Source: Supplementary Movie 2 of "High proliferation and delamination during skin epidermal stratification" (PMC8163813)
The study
The authors ask how a single-layered epithelium builds a stratified epidermis, and whether the orientation of basal cell divisions matters. They use mouse mutants, tissue measurements and live imaging of cultured embryonic skin.

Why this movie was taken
It is one of several time-lapse examples following single basal cells in skin explants without the study's mutations. Lateral skin from an E13.5 mouse embryo was allowed to roll up and embedded in agarose or Matrigel, so that the depth of the epidermis lies in the image plane; it was filmed between E13.5 and E14.5. All nuclei carry the reporter CAG::H2B-EGFP (grey), which labels chromatin. Yellow dots were added by the authors to mark the cell of interest and any progeny. There is a single panel, with no printed clock or layer labels. Frames are 7 min apart; 22 frames cover about 2.5 h. Scale bar 10 µm. Which microscope was used for this movie is not stated.

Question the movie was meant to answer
What does the marked basal cell do over time, and where in the tissue do it and any progeny lie?

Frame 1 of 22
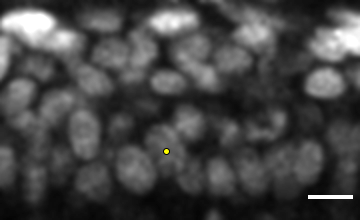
The embryonic epidermis is changing here from a single sheet into a layered barrier. Basal cells sit on the basement membrane, proliferate, and supply cells to the layers above, while a thin periderm covers the outside. In embryonic skin generally, a basal cell can divide along the sheet, adding basal neighbours, or across it, placing a daughter above. Basal cells can also leave the layer by delaminating without dividing. This movie follows one unmutated basal cell to see what it does and where any progeny end up.

H2B-EGFP marks only chromatin, so cell borders and the basement membrane have to be inferred. The lower row of upright, closely packed oval nuclei is probably the basal layer, bordering a dark zone that would be the dermal side. Rounder or flatter nuclei lie several deep above it, and the bright, flattened nuclei at the far edge are probably periderm, so stratification is already under way.

The marked cell appears to be in interphase: its chromatin is diffuse and mottled, with no condensed plate or separated sets. Its nucleus sits slightly higher than its basal neighbours and partly overlaps them, which may reflect crowding or nuclear movement within a tall cell. One position alone cannot show that it is leaving the layer.

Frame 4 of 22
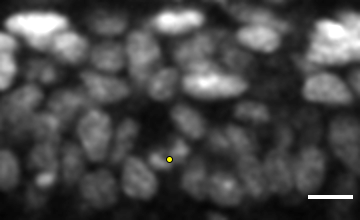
The marked basal cell has probably entered mitosis. Over about 21 min its diffuse chromatin shrinks and becomes patchy, then gathers into a bright, narrow band about 7.5 µm long, brighter at its two ends, with a dark zone around it. That fits chromosome condensation and nuclear envelope breakdown, with the cell rounding up and its cytoplasm excluding the chromatin label. The cell was therefore probably in late G2 or prophase at the start, so its slightly raised nucleus may reflect preparation for division rather than delamination.

The band lies about 30° to the basal layer, just above the neighbouring basal nuclei. It is most likely a tilted metaphase plate seen edge-on, or a prometaphase ring in section; the authors' dot covers its middle, so the two bright ends are not good evidence that chromosomes have separated. The division axis is still undecided, since spindles can rotate. With no membrane marker, basal contact cannot be judged.

Two other bright bodies appear suddenly: a flattened nucleus among the upper cells, perhaps entering the focal plane, and a small, compact one among the basal nuclei a few cells away, which could be a dying cell's condensed chromatin or part of a passing cell.

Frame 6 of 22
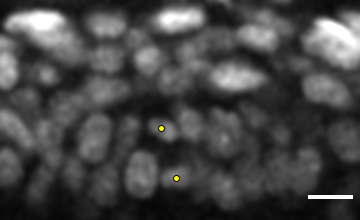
The marked basal cell has divided across the epithelium, placing one chromatin set above the other. Within one 7-min interval the single figure became two compact bars about 10–11 µm apart, so the spindle pulled the sister chromatids apart along an axis about 83° to the basal layer. The earlier band lay about 30° to the layer, as a metaphase plate seen edge-on would if its spindle were still oblique, near 60°. The spindle therefore probably swung some 25° toward upright as anaphase began; the lower bar still keeps the plate's tilt, while the upper one lies almost flat.

Over the next 7 min the sets barely move farther apart, and the axis tilts back to about 75°. Both become dimmer and less bar-like, which suggests telophase decondensation and nuclear reassembly, though focus may contribute to the lower one's dimming.

The lower daughter sits among the basal nuclei and the upper one lies a nucleus higher, where it could join the layers above. Cytokinesis and basement-membrane contact cannot be seen, and the upper daughter could still move back, as some do in embryonic epidermis.

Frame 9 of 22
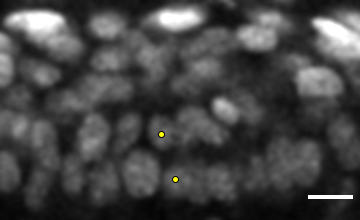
The two daughters are leaving mitosis and rebuilding interphase nuclei, and each stays in its own layer. Over about 21 min, the upper daughter's compact, tilted chromatin bar becomes a rounder, larger, dimmer nucleus. That fits chromosomes decondensing inside a re-formed envelope, which spreads H2B-EGFP through more volume. The lower daughter also becomes diffuse, though its outline blends into adjacent basal nuclei.

The nuclei remain roughly 10–11 µm apart on a steep axis, with no sustained approach. The lower daughter stays in the basal row and the upper one lines up with the second row of nuclei, so the near-perpendicular arrangement set at anaphase has held so far. This strengthens the case for a suprabasal daughter, but the upper cell could still keep a thin basal contact that a chromatin label would miss.

Higher up, the bright flattened nucleus changes shape and then disappears, and a smaller bright one appears deeper. They may be motile non-keratinocytes, such as melanoblasts or immune cells, or simply nuclei crossing the focal plane.

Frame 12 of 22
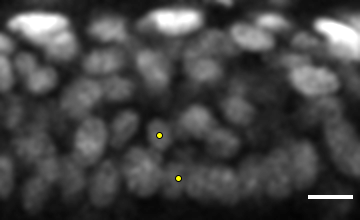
The two daughters hold the layers in which the division placed them, now as interphase cells. Over these 21 min their nuclei stay about 10.5 µm apart. The axis between them wavers by several degrees and ends slightly more oblique, but neither nucleus moves toward the other's layer. The lower daughter's nucleus is narrow and upright, wedged between basal neighbours, as expected for a cell settling back into a crowded basal layer. The upper daughter's nucleus remains small, oval and dim in the second row, with a dark gap on either side.

About 50 min after anaphase there is thus no sign of the upper daughter reinserting. In older embryonic epidermis, oblique divisions that swing back to planar mostly do so within about 30 min of anaphase (PMC6959978), so this pair may be past the likeliest time for an early return. Nothing here shows what holds the upper daughter in place, and a basal process would still be invisible.

The large, round basal nucleus beside the lower daughter becomes coarser and less smoothly outlined, perhaps from early condensation or overlap with another nucleus. The small bright nucleus above is gone within one frame, so its identity remains open.

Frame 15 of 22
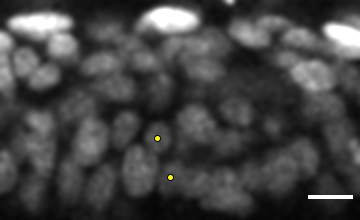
The two daughters keep their layers, but their nuclei now sit slightly closer together, and the axis between them is a little steeper. About 70 min after anaphase, the marked spacing has gone from about 10.5 to 9 µm, with the decrease confined to the last 14 min. The lower daughter's nucleus shifts sideways beneath its sister, while the upper one sinks by less than 1 µm. That probably reflects repacking in a crowded epithelium, and part of it may be uncertainty about where the lower nucleus ends. It is too small to count as reinsertion, though a continued descent would change that reading.

The upper daughter's nucleus is now a rounder, clearly outlined oval resting against the shoulder of a tall basal nucleus. The lower daughter's nucleus remains dim and wedged among basal neighbours, its edges hard to separate from theirs.

The large basal neighbour did not enter mitosis: its nucleus becomes smooth and narrows into an upright oval, so its coarse look earlier was probably overlap or focus. Such reshaping suggests that basal cells are squeezing one another as they settle.

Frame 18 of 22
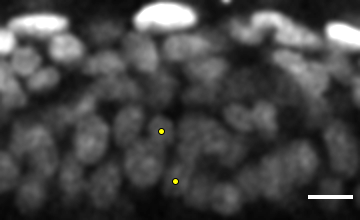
The two daughters keep to their separate layers: their nuclei move apart again, ending the slight descent that could have been the start of reinsertion. From about 9 µm, the spacing grows slowly at first, then faster, to about 11.5 µm, roughly 90 min after anaphase. The upper daughter's nucleus rises about 1.5 µm while the lower one sinks by just under 1 µm, and the axis between them stays steep. The earlier approach therefore looks like a passing rearrangement.

The tall basal nucleus beside them becomes rounder and rises beneath the upper daughter, its lower edge lifting about 1.5 µm off the base, while the lower daughter's dim nucleus is wedged toward the base. Nuclear shuffling among crowded basal cells may thus be nudging the upper daughter outward, though active movement by the daughters is also possible.

Among the suprabasal cells, a bright, elongated nucleus appears within one frame, rounds up by the next, then dims. Such rapid reshaping favours a motile non-keratinocyte, perhaps a melanoblast or immune cell, although focal shifts could contribute.

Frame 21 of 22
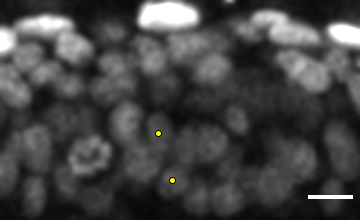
The two daughters still hold separate layers about 110 min after anaphase, while a nearby cell enters mitosis. Their nuclei fluctuate around 11–13 µm apart and finish near 11 µm, with no sustained approach. The lower nucleus is now rounder and better outlined within the basal row, and the upper one is an upright oval above it. This further supports a stable pair in two layers, although hidden basal contact remains possible.

The large basal nucleus beside them keeps rising and dimming, so its lower edge is now about 2.5 µm higher than six frames ago and clear of the base, above the lower daughter. It could be starting to delaminate, or be moving within a tall cell that is still attached.

A large nucleus that has sat in the second row since the start, with basal nuclei beneath it, narrows and grows coarser, then within 7 min becomes a lumpy chromatin ring with a dark centre, about 3 µm deeper than it began. This is probably a prometaphase ring, though late prophase chromatin against the nuclear envelope could look similar. It may be a basal cell rounding up high, or a dividing cell of the layer above; at this stage that layer proliferates about as fast as the basal one (PMC12331242). If the ring is seen end-on, the spindle currently points out of the image plane and along the epithelium, unlike the marked division, but it could still rotate.

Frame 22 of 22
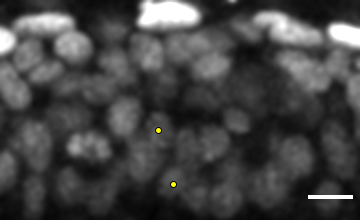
The neighbouring mitotic cell is gathering and probably reorienting its chromosomes. Within 7 min its open ring becomes a shorter, brighter band of clumps, about 10 µm wide and roughly parallel to the basal layer, surrounded by chromatin-free cytoplasm that is widest on the basal side. A ring tilting toward edge-on as the metaphase plate forms would explain this, and would turn the spindle toward the depth of the epithelium. That weakens my earlier suggestion that it pointed along the sheet. A different optical section, or early separation of the two outer clumps, could look similar, and the movie ends before the division axis is settled.

The marked daughters remain interphase cells in separate layers about 2 h after anaphase. Their nuclei are about 12.5 µm apart, within the recent fluctuation. This basal cell therefore divided nearly perpendicular to the sheet, leaving one basal daughter and one above it, with no reinsertion during filming. Their differentiation and any hidden basal contact remain untested.

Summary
A basal cell of this embryonic epidermis divides across the sheet, and its two daughters come to occupy different levels. H2B-EGFP shows the chromatin throughout. The marked cell began with diffuse chromatin in a nucleus slightly above its basal neighbours, and by about 21 min had condensed it into a band about 30° to the layer. By 28 min the sister chromatids had separated along a steeper axis, about 83°, so the spindle probably swung upright as anaphase began. One set lay in the basal row and one a nucleus higher. Both decondensed over roughly the next 30 min.

The daughters then stayed in separate rows to the end at 147 min, about 2 h after anaphase. After anaphase the axis between them stayed steep, about 65–80° to the layer. Their spacing dipped to about 9 µm near 98 min, then recovered to 11–13 µm, so the upper nucleus showed no sustained return. Meanwhile a large basal neighbour rose off the base, and another cell entered mitosis at about 140 min.

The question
The marked basal cell divides once, steeply across the sheet, leaving one daughter nucleus in the basal row and the other just above it until filming ends. The movie answers this clearly for nuclear behaviour and position. Frames 1–4 show entry into mitosis, frames 5–6 the separation, and frames 9–22 the two positions being held.

A steep division does not by itself guarantee this outcome. In the study's Supplementary Movie 1, a pair starts about as steeply (72–76°) and 9–10 µm apart, but within about 30 min closes to 7 µm and tilts below 50°. The study's movie descriptions count 44 of 94 such upper daughters remaining in the basal layer, and 50 of 94 lingering in a second layer, as here. So this movie is one of two common outcomes, and later events after anaphase matter too.

The answer is partial for layer identity and fate. Without membrane, basement-membrane or differentiation markers, a thin basal contact would be missed, and the upper daughter could still return later.

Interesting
First, the late mitosis (frames 21–22) arises from a nucleus that sits in the second row, above basal nuclei, from the first frame. It could be a basal cell rounding up away from its base, or a suprabasal cell still proliferating, as cells of this layer do at this stage (PMC12331242). I cannot tell which; membrane imaging with K14 and K10 markers, and longer filming, would decide.

Second, the large basal nucleus beside the pair rises steadily from about 98 min to the end, its lower edge lifting nearly 3 µm, while the daughters' spacing recovers. It may be starting to delaminate, a route the same study reports in other basal cells, and may nudge the upper daughter outward. My confidence in either is low: this is one nucleus, with no membrane marker, and the spacing change is only a little larger than its usual scatter. Tracking many cells in 3D with a membrane label, and ablating neighbours, would test it.

Third, some flattened surface nuclei, probably periderm, are far brighter than others at the same depth (frames 18 and 22), bright enough to saturate the display, so depth alone is unlikely to explain it. Denser chromatin, extra DNA, reporter differences or focus are possible. The difference is clear, its cause uncertain; DNA-content measurements with a periderm marker would help.

